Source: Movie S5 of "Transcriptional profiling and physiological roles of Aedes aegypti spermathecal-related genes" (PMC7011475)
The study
The authors compare gene expression in spermathecae (female sperm-storage organs) of virgin and inseminated Aedes aegypti mosquitoes, then knock down eight selected genes by injecting double-stranded RNA and examine female survival, eggs, spermathecae and stored sperm.

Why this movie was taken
It is part of the sperm inspection after knockdown. The female was injected with dsRNA against a Na+/Ca2+ exchanger transcript (AeSigP-66,427), mated and blood-fed; the caption gives day five after blood feeding (the methods say day three for this assay). Her spermathecae, three per female, were freshly dissected in PBS, put under a cover slip and viewed by light microscopy (Olympus BX50) at room temperature. A reservoir, the rounded capsule that stores sperm, was gently broken mechanically to free its contents. No fluorescent marker is described. Single view, no labels. Frame interval, playback speed and scale bar are not given; the paper quotes reservoir lumens of about 100 or 75 µm in diameter.

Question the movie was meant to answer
Do the sperm of this knockdown female move or not once the reservoir is broken?

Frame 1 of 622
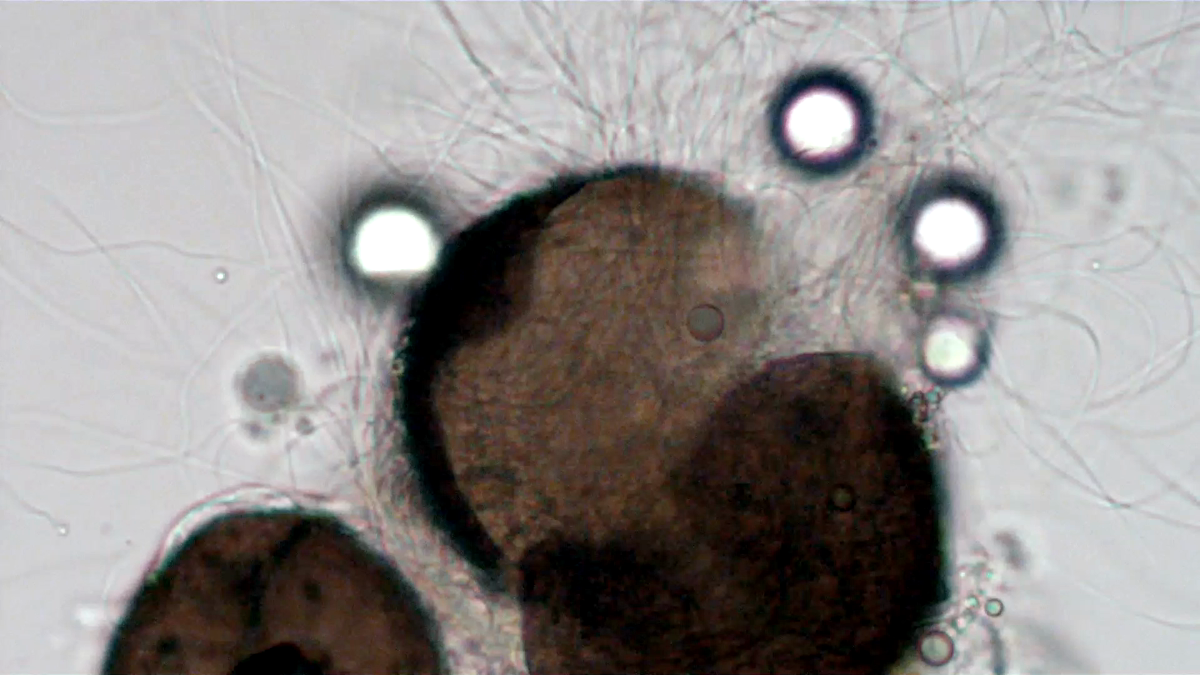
A female Aedes aegypti mates early in life and then fertilises egg batches from sperm held in three spermathecae. Each has a hard, tanned cuticular reservoir, served by epithelial and gland cells, that empties through a duct. Those cells are thought to supply the secretions and ion balance that keep sperm alive and able to swim. Na+/Ca2+ exchangers typically use the sodium gradient to export calcium, and calcium helps set flagellar beating in many sperm. The dsRNA went into the female, whereas the sperm came from a male, so any defect would most likely act through her storage environment rather than loss of the exchanger made in the sperm themselves.

Here the large central reservoir has been broken: its brown cuticle wall gapes on the side facing the neighbouring dark capsule, and a dense mass of hair-thin sperm fills the gap and fans into the PBS. The female was therefore inseminated and still held abundant sperm after her blood meal. The sperm form loosely aligned bundles near the opening and separate, gently curved threads farther out. Part of another capsule lies alongside, with a thin pale layer over its cuticle, probably epithelium. Curved flagella in one frame could be beating or passively bent, so motility remains open.

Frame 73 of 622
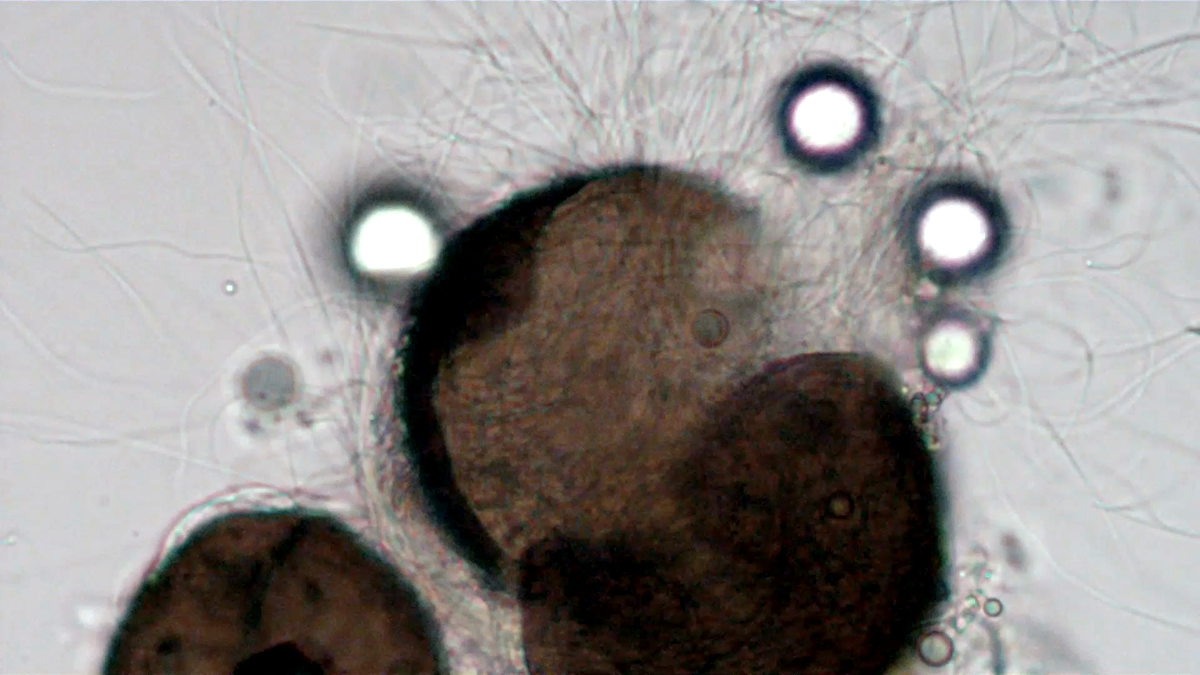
At least a few of the freed sperm are beating under their own power. Beyond the neighbouring capsule, near its junction with the breach, and among the strands farther out, some tails flick back and forth about every four to six frames, or faster, while the capsules and nearby air bubbles show no matching rhythm. Fluid drift would not make single tails oscillate this way, so flagellar dynein motors, fuelled by ATP, are probably sliding axonemal microtubules. These sperm therefore kept energy and motor function through storage in the dsRNA-treated female.

A slower change lies on top of this. Wide loops beyond the neighbouring capsule shift into partly straighter courses, and long sperm on the opposite side move sideways while one wavy thread keeps much of its shape. A small particle there also drifts, by a few micrometres if the reservoir is about 100 µm wide, so flow and uncoiling after release may cause much of the slow movement. At the breach the dense mass only realigns gradually. With no time scale, the beat cannot be given in hertz or called normal.

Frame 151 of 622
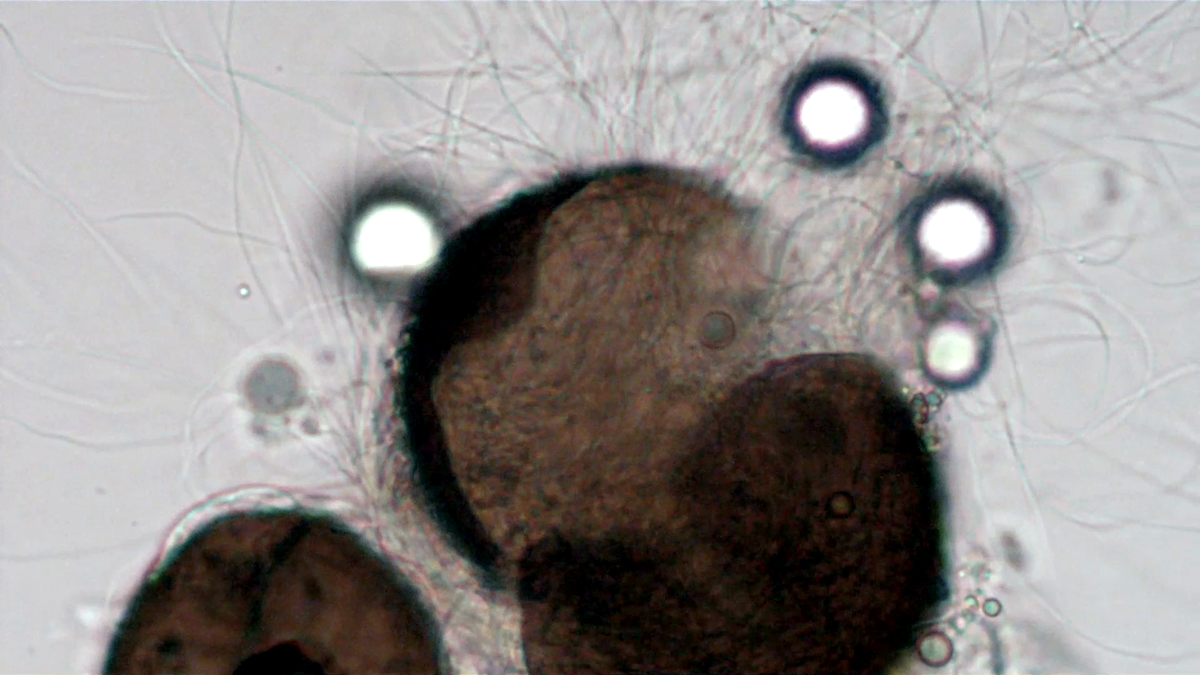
The sperm beyond the neighbouring capsule go through their largest rearrangement here. Near the start a long strand lying across the loops shifts, and within a few frames it is gone while its neighbours take new courses; a small dark body travels along it at the same moment. So abrupt a local change is probably a tail whipping or pulling free, although one tail releasing another under tension could also do it. Farther out, a strand keeps up a small, rapid flicker, the clearest sign of an active flagellum in this interval.

At the breach, a broad arch made by one or a few tails emerges slowly from the packed mat and becomes distinct, while straighter bundles persist beside it. It shows no fast rhythm, so elastic uncoiling, slow bending or movement into focus could each explain it. The small particle on the opposite side drifts several micrometres toward the reservoir, so slow flow is present too.

The capsules do not contract, so wall squeezing is not expelling the sperm. Motility was not abolished in this female, but most tails show only slow change.

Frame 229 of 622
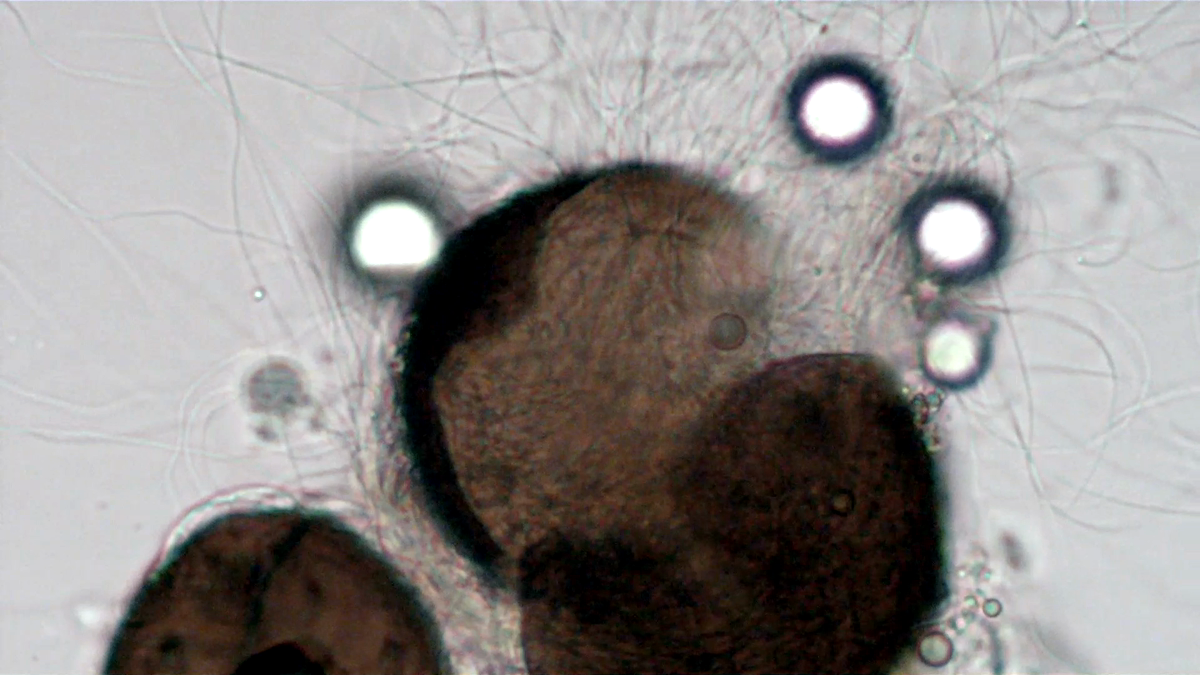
The sperm beyond the neighbouring capsule settle into a more lasting layout, while a few go on beating inside it. The large arc and the straight tail crossing it find their places early, then move little. Near the edge of the breach, a tail meanwhile flicks about once every five frames, or faster, with the neighbouring capsule still. Drift is therefore fading faster than motility, which separates the two: slow rearrangement was probably recoil and flow, and the flicker is dynein-driven bending.

On the opposite side, a long thread swings from side to side more slowly, about once every 20 frames, as others keep their course. This may be a slower active bend or a tail jostled by neighbours.

At the breach, the broad arch holds its place for most of the interval, then fades, leaving a mat of shorter, aligned threads. The opening was at least partly reversible, which elastic uncoiling alone would not predict, although the tails may simply have left focus.

Because these sperm now sit in PBS, their beating reports capacity retained from storage, not how the female's ions regulated them inside the reservoir.

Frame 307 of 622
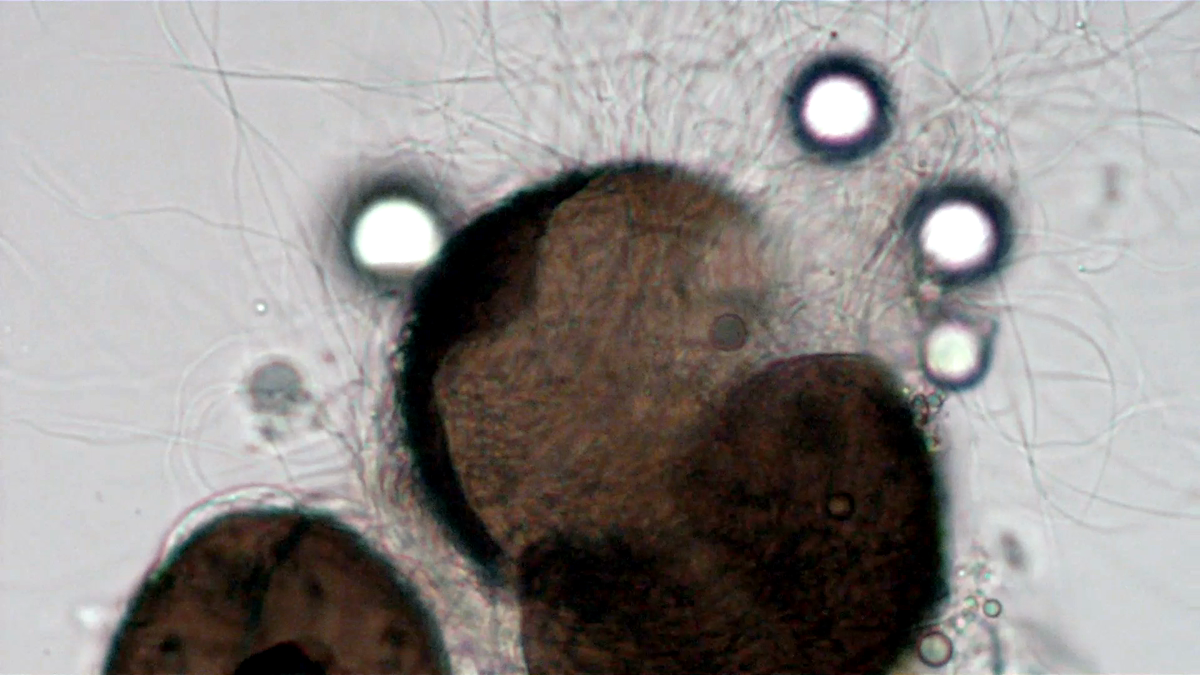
A few sperm keep beating while the rest of the population barely changes. Beyond the neighbouring capsule, the large arc, the long tail crossing it and the straight tail within it hold the same arrangement and shift only slightly. Within that fixed layout the straight tail now flicks every six or seven frames, or faster, the tail near the breach edge still oscillates, and strands farther out show a similar rhythm. Dynein-driven bending on retained ATP therefore continues in these cells.

The mat at the breach stays packed and the broad arch does not return. Through the thinner part of the broken wall, strands inside the capsule change only slowly and show no fast beat. Sperm in an intact reservoir of the paper's control female, filmed one day after mating, churn visibly within a few frames, so those still inside here look largely quiet, although the stage and conditions differ.

Mosquito sperm are known to be longer than the reservoir is wide, so tails caught in the mass or against glass are probably tethered. Little net travel need not mean weak motility, but the missing beat in most crowded tails is not explained by tethering alone.

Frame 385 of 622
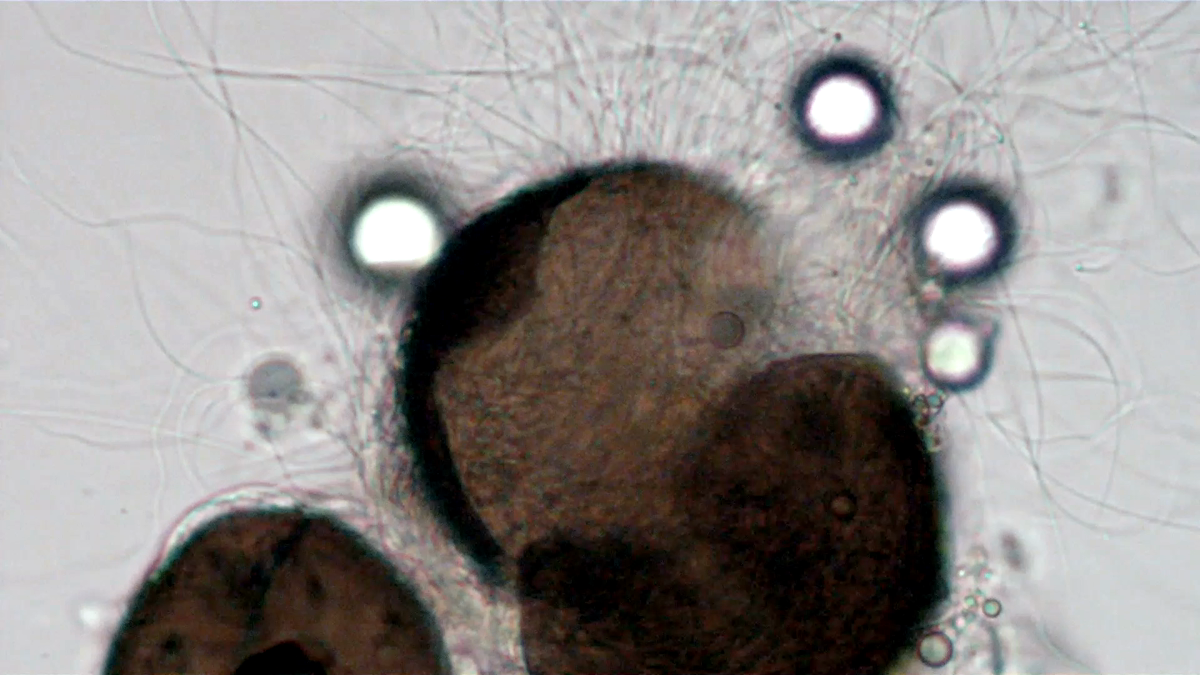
One long sperm on the side away from the breach makes the main movement of this interval. Its tail first lies steeply down toward the debris, then bows outward and swings away from the reservoir, with its lower end apparently held at the debris. The small particle close by moves far less than this sweep, so flow explains it poorly. Active bending of an anchored flagellum is probable, though release of a stuck, bent tail could also spring it outward. The long wavy thread behind it keeps its course, as it has from the beginning.

Beyond the neighbouring capsule, the arc, crossing tail and straight tail keep their layout. The straight tail still flicks about every five or six frames, or faster, and the tail at the breach edge continues in its own, slowly changing rhythm. These separate rhythms argue for individual flagellar motors with usable ATP rather than a shared vibration or current.

At the breach, threads shift slowly without a fast beat. Above the intact wall, sperm remain a fan of roughly aligned arcs, probably oriented by side-by-side crowding. I still see no clear wave running along a tail, so beat quality stays untested.

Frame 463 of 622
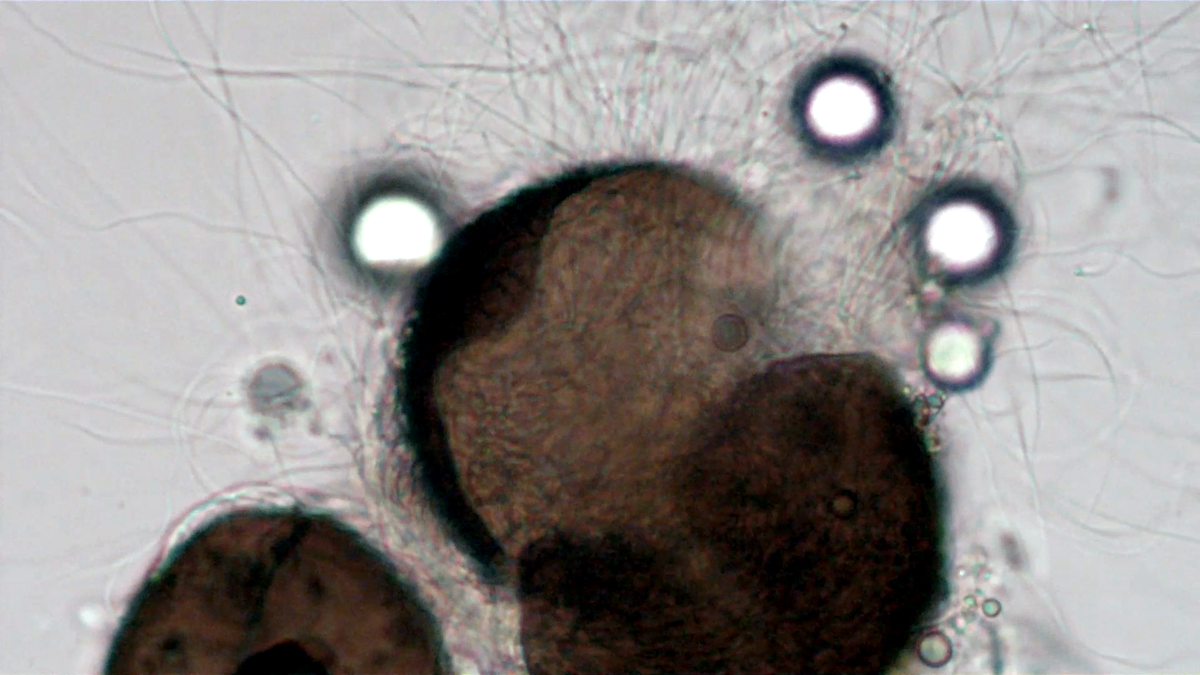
The anchored sperm beside the debris completes its swing. Its free end sweeps down until the tail lies almost flat, pauses, swings back a little, and then is no longer distinct. Neighbouring threads scarcely follow, so this is movement of one cell, probably active bending with some recoil, and it had looked merely lost from view in widely spaced frames.

Beyond the neighbouring capsule, the same arc and straight tail remain in place, and a new short wavy tail emerges from beside the capsule edge. The straight tail beats about every five frames, or faster, and strands farther out flick in a similar rhythm, so these flagella still have usable ATP in PBS. The tail at the breach edge shows a different rhythm that drifts smoothly from its earlier one, as a cell changing its own beat rate would.

The small particle near the debris now drifts a few micrometres away from the reservoir and passes through focus, so weak flow or settling is present. Strands behind the thinned wall, the mat at the breach and the fan above the intact wall change only slowly, without a visible fast beat, and no burst of sperm leaves.

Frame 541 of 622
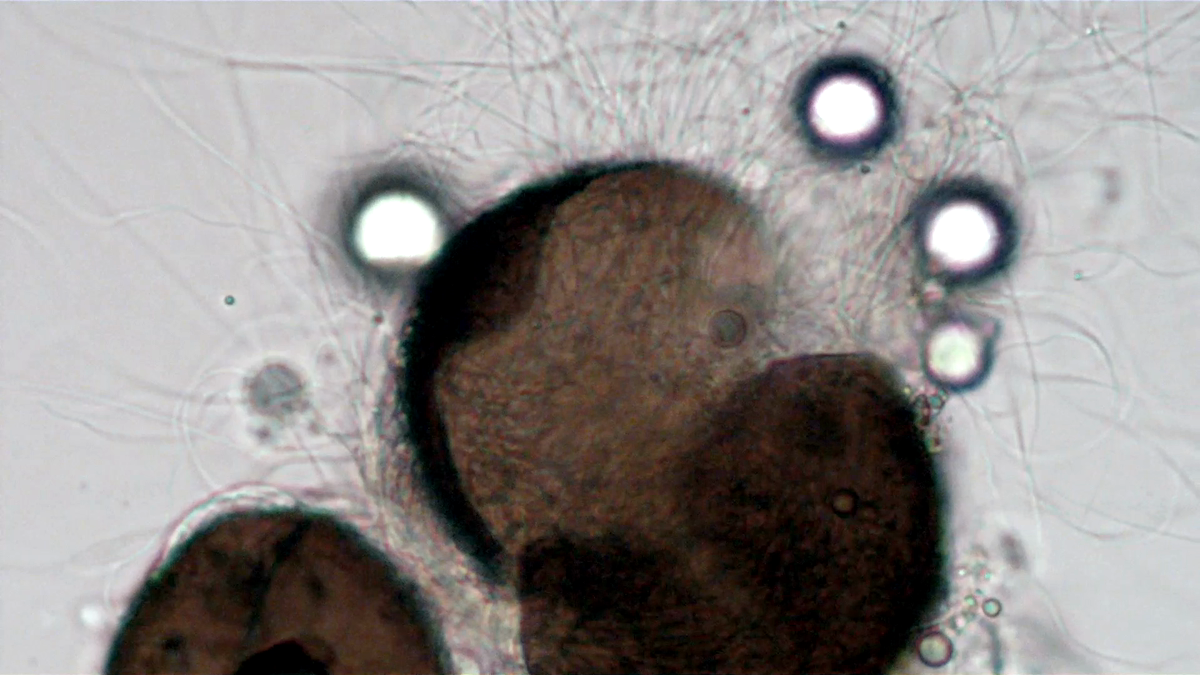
A small number of sperm still beat late in the recording, while most hold their shape. Beyond the neighbouring capsule, the large arc and the straight tail stay where they were; the straight tail flicks about every five frames, or faster, and strands farther out oscillate at a similar pace. The short wavy tail beside the capsule lengthens toward the arc, which may be a sperm working its way out or more of one tail coming into focus. The tail at the breach edge keeps its separate, drifting rhythm. Dynein in these cells therefore still has usable ATP.

On the opposite side, activity is lower. A curved tail around the debris keeps nearly the same arc. It could be stuck to glass, quiescent or dead; the movie cannot tell these apart, and none points specifically to the knockdown.

The small particle near that debris continues its slow drift away from the reservoir, so weak flow persists, yet the stationary arc beside it argues against flow reshaping every tail.

At the breach, behind the thinned wall and in the fan, the sperm shift only slowly with no visible fast beat, and no mass release follows.

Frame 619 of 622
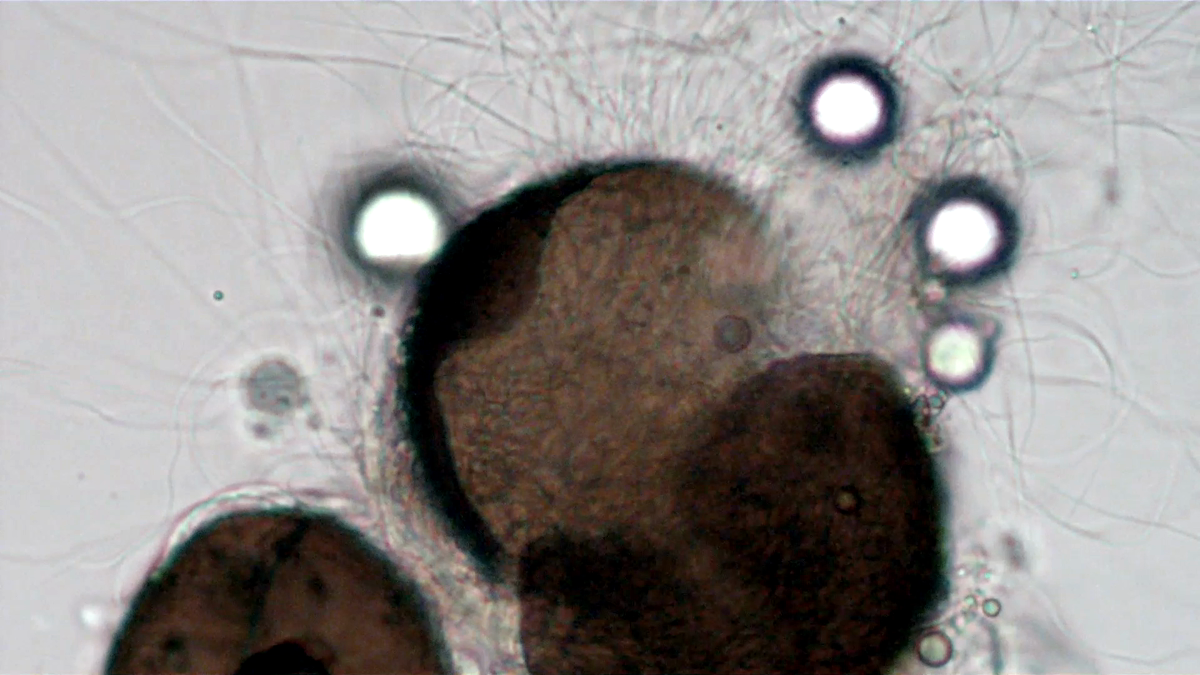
Some sperm are still beating as the recording ends, so they probably retain usable ATP and working dynein. Beyond the neighbouring capsule, the arc and the straight tail keep their long-held layout, and the straight tail still flicks about every five frames, or faster, swinging roughly 2 µm at its most mobile part if the reservoir is about 100 µm wide. The tail at the breach edge and strands farther out also continue to oscillate, each at its own rhythm, while the capsules do not move.

On the opposite side, the outer threads slide into new courses more slowly, and the arc around the debris fades without clearly moving. The small particle keeps drifting away from the reservoir, so weak flow persists and may carry those threads. The mat at the breach and the fan above the intact wall stay packed and nearly still.

For this female, the answer is that some stored sperm move actively once freed, but visible beating is limited to a minority of tails. Her treatment did not abolish motility. The movie shows neither how far the exchanger was depleted nor whether beating or fertilising ability is normal.

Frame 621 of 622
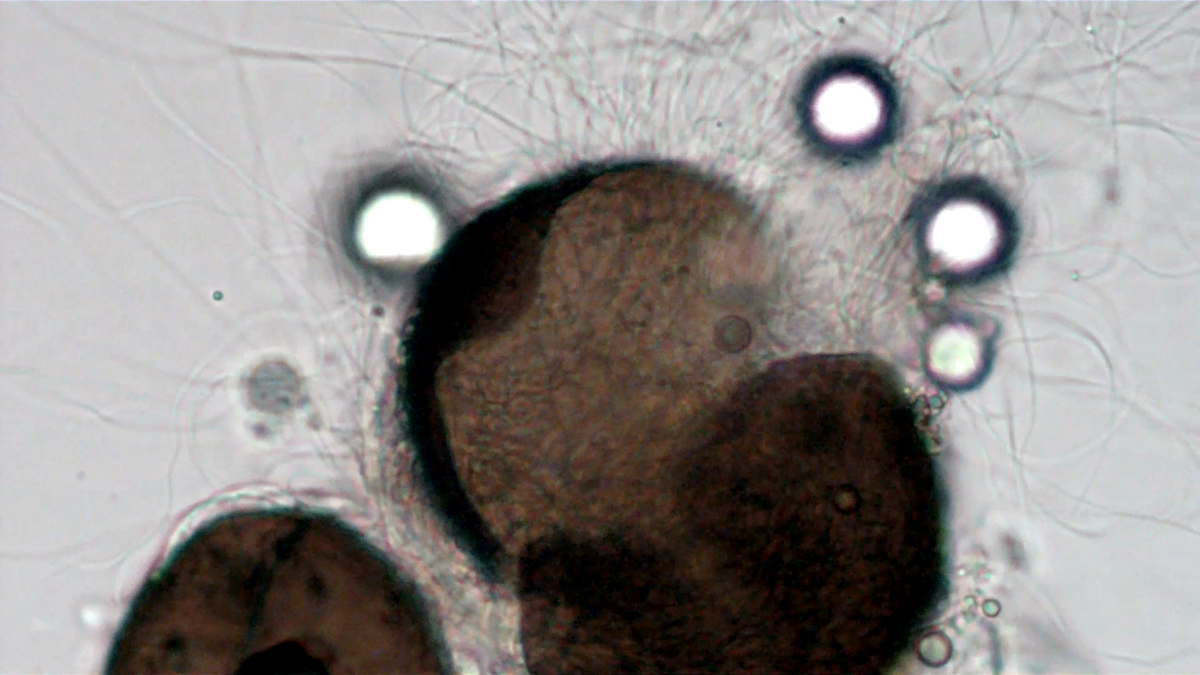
The sperm change little over these last two frames, as expected over so short an interval. The packed tails at the breach, the arc and straight tail beyond the neighbouring capsule and the fan above the intact wall keep essentially the same courses. This does not mean the flagella have stopped. Where tails were beating just before, the small difference between these two frames is as large as in other equally short steps, and two frames cover only part of one swing.

The contrast between time scales is informative. The overall layout now holds for hundreds of frames, whereas a few tails flick within several. The arc around the debris differs mainly in clarity, so its earlier fading is weak evidence that this tail moved. The reading stands: some stored sperm from this treated female remained motile after release, many showed no visible beat, and normal beating and fertilising ability are untested.

